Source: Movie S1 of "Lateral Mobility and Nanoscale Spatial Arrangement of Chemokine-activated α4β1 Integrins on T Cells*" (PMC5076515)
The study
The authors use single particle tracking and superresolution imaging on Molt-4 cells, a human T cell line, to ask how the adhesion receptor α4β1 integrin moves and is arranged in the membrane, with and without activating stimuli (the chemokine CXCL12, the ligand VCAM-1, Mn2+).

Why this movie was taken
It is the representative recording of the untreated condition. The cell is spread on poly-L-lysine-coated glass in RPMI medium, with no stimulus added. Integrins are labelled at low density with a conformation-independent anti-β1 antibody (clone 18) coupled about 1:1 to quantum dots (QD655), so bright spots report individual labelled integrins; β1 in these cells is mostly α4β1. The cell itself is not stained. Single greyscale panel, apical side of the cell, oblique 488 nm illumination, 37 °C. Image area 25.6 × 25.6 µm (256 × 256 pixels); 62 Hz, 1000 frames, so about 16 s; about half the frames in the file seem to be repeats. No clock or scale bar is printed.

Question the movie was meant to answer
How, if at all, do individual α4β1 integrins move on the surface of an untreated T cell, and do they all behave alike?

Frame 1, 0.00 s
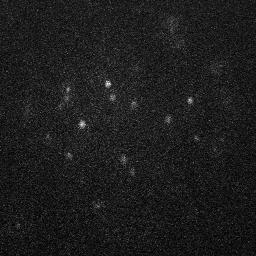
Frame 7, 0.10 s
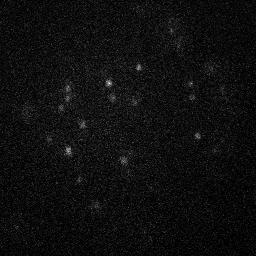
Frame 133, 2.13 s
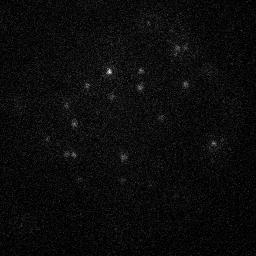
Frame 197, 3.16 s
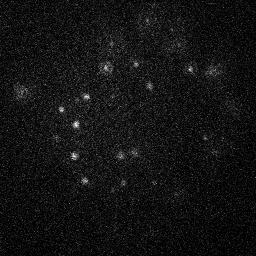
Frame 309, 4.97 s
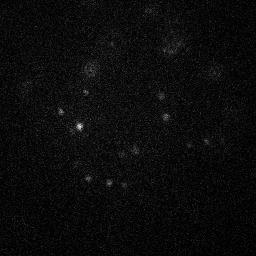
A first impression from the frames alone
Receptors keep to private territories about 1-1.5 µm wide for roughly 10 s. Seen (positions read by eye from the sheets, identities joined across blinks): the dim receptor at the end of the lower row keeps reappearing within about 1 by 1.5 µm from 0.45 to about 14.7 s, and within about 0.5 by 0.7 µm from 4.1 to 8.3 s. One between that row and the middle keeps within about 1 by 1.1 µm from 0 to 10.6 s. The lower-flank receptor keeps within about 1.5 µm from 5.5 to 16.1 s, and the ringed one within about 1.2 µm from 4.6 to 11 s, before its final hold. With the short-time coefficient near 0.1 µm²/s given in the summary, free diffusion for 10 s should usually span more than 2 µm in each direction. Inference: receptors that look mobile over half a second may be corralled over seconds by a cortical mesh, membrane folds or slow partners. This is a time scale the held-or-mobile notes do not describe. Slow free diffusion, or different dots lighting in the same area, could also produce it.

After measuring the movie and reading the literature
Receptor 'territories' fit ordinary free diffusion
On this one T cell, a few integrins stay within 1-2 micrometres for around 10 seconds, but only 1 or 2 of 29 followed tracks are more compact than free wandering would usually give, so private territories for most receptors are not supported.

The claim is that integrins that look mobile over half a second are penned into areas 1-1.5 µm wide for about 10 s. What could not be tested comes first: this is one cell and one movie, with no actin drug, two-colour or non-blinking label and no depth information, so nothing here tests a cause.

I located the dots in all 500 available frames, linked them across blinks, and compared them with simulated free walkers given the same diffusion coefficients, starting points and blink patterns, run through the same linker.

The small spans are partly there. Of four named receptors, the one between the lower row and the middle kept within 1.03 × 0.80 µm for 8.3 s. The flank and end-of-row receptors covered about 1.8 × 1.6 and 1.9 × 2.2 µm, and the ringed one is too defocused to measure.

The inference fails for most receptors. The first is simply slow: a free walker with its D of 0.034 µm²/s would range 0.97 µm. The flank receptor is somewhat compact (p=0.045), but 1 of 29 tracks (2 of 29 on re-run) is what chance gives, and it walked about 1.2 µm into its area in about 0.6 s. Apparent diffusion is flat from 0.144 µm²/s at 0.13 s to 0.146 at 7 s; only nine tracks reach 10 s.

The test would see a general effect: when all receptors are given 1-1.5 µm territories lasting about 8 s or more, 34-76% of tracks turn compact. It is weaker for a minority: with 15% confined, 2 of 8 simulated movies look free; with 30%, none of 8.

Several measurements lean the other way. A strict linker lowers diffusion at 7 s to 0.075, low but inside the free range of 0.061-0.145. A linker-free count shows extra returns at 5 s, reached by 7.5% of free simulations. Nine tracks along the lower margin lean compact (Fisher p 0.033-0.23 by linker), a group chosen after looking, and free simulations also reach 0.032. Edge geometry or crossed links could explain them.

The paper shows immobile, confined and Brownian tracks and near-linear mean MSD, only to about 0.25 s; Figs 3-5 and S1-S5 add no longer times. The nearest known result is the source itself. What is added is that free-looking motion continues to about 7 s in this cell, an ordinary extension. Actin hindrance of integrins and channels is known elsewhere.

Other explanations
1. Most receptors corralled in 1-1.5 µm territories for about 10 s: contradicted by linear MSD, p values and positive control. About 3%.
2. A minority weakly confined, perhaps at the lower margin, by real hindrance or by steep membrane seen in projection: not excluded up to roughly 15% of receptors. Margin grouping was chosen after seeing the data, links in the crowded row are ambiguous, and the two causes were not separated. About 10%.
3. Different dots lighting in one place: possible across long blinks; the linker-free count shows only a non-significant excess at 5 s. May affect (a) and (d).
4. Localisation noise and defocus: explains the ringed receptor (1 of the 4 named).
5. Slow rather than corralled: best reading for (b), D 0.034, p_rg 0.416. Its track lingers in a few patches, which could be slow hops, but this is one track and untested.

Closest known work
Nearest: PMC5076515 (source, opened): same receptor, label and cell type; Brownian mean MSD to about 0.25 s and sub-second confined examples. What is left as new is only that linearity extends to about 7 s in one cell, an ordinary extension.
PMC4751618 (opened, passages): LFA-1 nanoclusters on monocytes, CPD analysis for times beyond 1.5 s; slow fraction alpha 0.66 with SMase, 1.1 when cytochalasin D is added. Actin hindrance of an integrin; different integrin, cell and treatment.
PMC2768823 (opened, passages): LFA-1 on T cells, 4 s tracks, two-state switching tied to cytoskeletal binding, not spatial territories.
PMC5500227 (opened, passages): quantum-dot-labelled Kv channels in HEK cells transiently confined by imaged actin fences; the mechanism the reader proposes, in another protein and cell.
PMC4063950 (opened, passages): LFA-1 on monocytes and dendritic cells, mobility tied to activation and anchoring; no micrometre territories in the passages read.
PMC3183067 (search abstract only): curvature biases projected tracking.

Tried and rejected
Repeated frames among those kept, and camera shift: none. Linker settings: four on data and on free simulations; data stay within or close to the simulated range. The exception is the 5-frame gap, where apparent D at 7 s is 0.214, above the simulations (0.069-0.189), i.e. wider rather than confined. Each track's own D or one shared D: both match. Linker-free excess at 5-7 s: reduced after masking dust, the held dot and the ringed receptor and running more simulations. Broad-centroid tracking of the ringed receptor: too noisy. The clock is uncertain because half the file frames are repeats; data and simulations share it, so the free-versus-confined comparison does not depend on it, but absolute D and seconds do. My pooled D (0.144) is higher than the paper's mean (0.083); a clock error, this cell, or analysis could be why.

